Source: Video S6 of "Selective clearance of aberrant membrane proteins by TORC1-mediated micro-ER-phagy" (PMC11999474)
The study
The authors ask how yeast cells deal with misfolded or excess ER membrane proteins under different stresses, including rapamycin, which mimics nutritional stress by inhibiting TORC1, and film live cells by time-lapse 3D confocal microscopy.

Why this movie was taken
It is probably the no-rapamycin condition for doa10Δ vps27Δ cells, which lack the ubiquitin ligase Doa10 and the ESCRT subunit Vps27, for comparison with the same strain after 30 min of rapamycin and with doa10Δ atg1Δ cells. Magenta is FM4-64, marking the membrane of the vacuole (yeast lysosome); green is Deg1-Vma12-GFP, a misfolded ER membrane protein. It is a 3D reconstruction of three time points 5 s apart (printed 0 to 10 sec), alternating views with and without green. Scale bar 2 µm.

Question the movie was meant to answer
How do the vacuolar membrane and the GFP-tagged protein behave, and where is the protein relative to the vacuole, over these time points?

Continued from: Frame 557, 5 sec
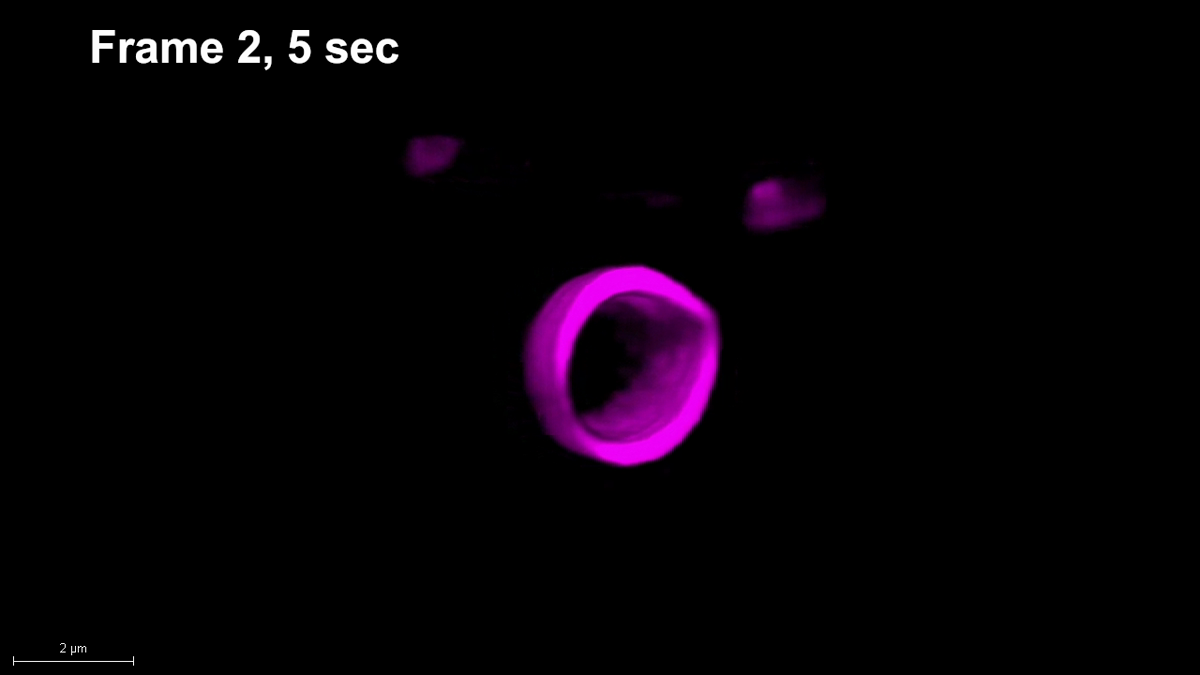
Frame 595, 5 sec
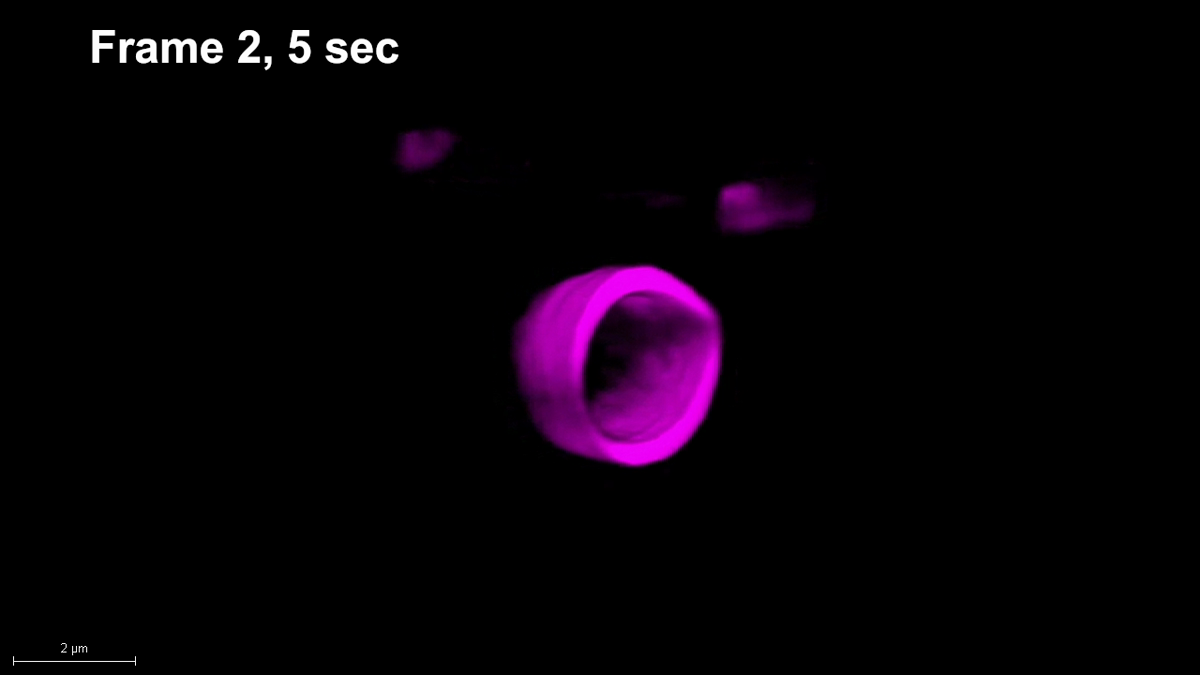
The vacuole is unchanged, since the clock still reads 5 sec and the same volume is turning further, so its broader flank and narrower opening are not swelling or constriction. The turn exposes a deeper part of the cytosolic face opposite the small FM4-64-positive body. That membrane is convex, with shallow streaks and no pit or neck, so it shows no large microautophagic fold starting there.

A slight shoulder appears near the deep edge of this face, much as it did at 0 sec. It could be a lasting contact with an unlabelled organelle, but blurring along the optical axis would recur in the same way, so its recurrence does not decide between them.

The dim patch behind the blunt corner stays with the same part of the wall and runs toward the poorly captured far cap, and a dim sector also marks the opposite flank. That pairing favours dye orientation over a distinct membrane domain or an organelle contact as the source of the dimness. Deg1-Vma12-GFP is still not displayed.

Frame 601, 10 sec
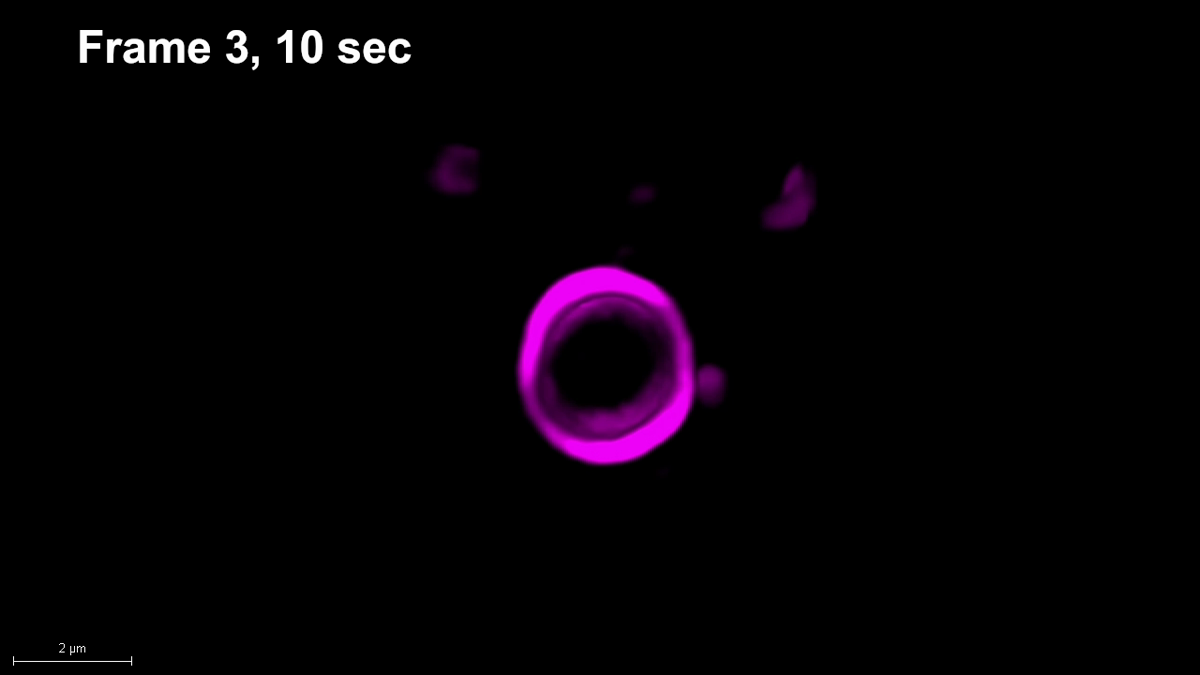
The vacuole printed as 10 sec adds no new state to this movie, because it is the 0 sec volume again: the rim, both dim arcs, the small FM4-64-positive body and even the faint structures around the cell match, and they go on matching through the rest of the turn. Living membranes would not return so exactly, so this is one volume shown under two times, and nothing here shows a structure lasting 10 s.

The companion series of this cell suggests which label is right. This rounder outline matches its third time point and the 5 sec outline its second, so the volume probably belongs at 10 sec and the true 0 sec volume is missing. On that reading the outward corner softens between 5 and 10 sec and the vacuole rounds up, as a slack membrane would when a local pull or push is released, although the cause is not visible.

No labelled pocket or vesicle enters the lumen in any view, so large-scale microautophagy remains unsupported. The small body lies against the rim when viewed end-on and stands apart when turned, without fusion. Deg1-Vma12-GFP is not displayed here or in the remaining views.

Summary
The vacuole, yeast's degradative compartment, probably shows its no-rapamycin baseline here. Without Doa10, Deg1-Vma12-GFP should largely escape proteasomal disposal. Vps27 loss tests whether another route, such as microautophagy, needs ESCRT-0.

FM4-64 outlines one rounded vacuole about 3 µm across. Turning it showed no large inward fold or labelled vesicle, although its caps were poorly captured. The movie holds only two different volumes: the one printed 10 sec is the one printed 0 sec, shown again through its whole turn. In the 5 sec volume the rim has a blunt outward corner, reaching about 6% beyond the mean radius against about 1% in the other volume. A small FM4-64-positive body stays beside the vacuole in both, without visible fusion.

A companion 20-frame series of the same cell suggests the true order. Its second time point matches the 5 sec outline and its third matches the repeated one, while its first has a still sharper corner. The repeated volume is therefore probably the real 10 sec, and the real 0 sec is missing. The vacuole most likely rounds up over these 10 s; the corner did not form between 0 and 5 sec.

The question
This movie answers the question partly for the membrane and not at all for the protein. In both volumes the vacuolar membrane stays closed, with both visible flanks free of a large inward pocket, while one corner differs modestly, by at most about 0.2 µm. Another movie of the study appears to show a vacuole deeply indented around GFP-labelled ER, so a pocket of that size should have been visible. Small folds and events at the caps could be missed.

No frame of the file displays Deg1-Vma12-GFP. I cannot say whether it lies in ER, beside the vacuole or inside its lumen, and missing display does not mean missing protein. Nor can this movie alone show whether absent rapamycin or Vps27 loss causes the quiet membrane. In other work, vps27 and other ESCRT mutants were impaired in microautophagy of vacuolar membrane proteins after TORC1 inactivation (PMC7542719), so either could contribute.

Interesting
1. The membrane's outward corner probably relaxes within about 10 s. Its presence in two successive companion volumes argues against a drift artefact in one stack. Nucleus or ER contact could have pressed or tethered a slack membrane there. My confidence is moderate to high in a real, relaxing deformation and low in contact. Faster single-plane imaging with nuclear, ER and Nvj1 markers would test this.

2. The small FM4-64-positive body remains near the vacuole, shifting by only about 0.05 µm between the two volumes, with a gap that changes with viewing angle. It could be a perivacuolar class E compartment, as seen in other vps27 cells (PMC7542719), or a small vacuolar lobe. My confidence is moderate that it is separate and low about its identity. An endosomal marker, Vph1, longer tracking and VPS27 restoration would help.

3. FM4-64 is dim along two opposite arcs of the rim in both volumes. The companion series of this cell and a second cell share that axis within a few degrees, so dye orientation relative to the light is the likely cause and my confidence in membrane domains or contact sites there is very low. Rotating the excitation polarisation should move the arcs; real domains or contacts would stay with the cell.

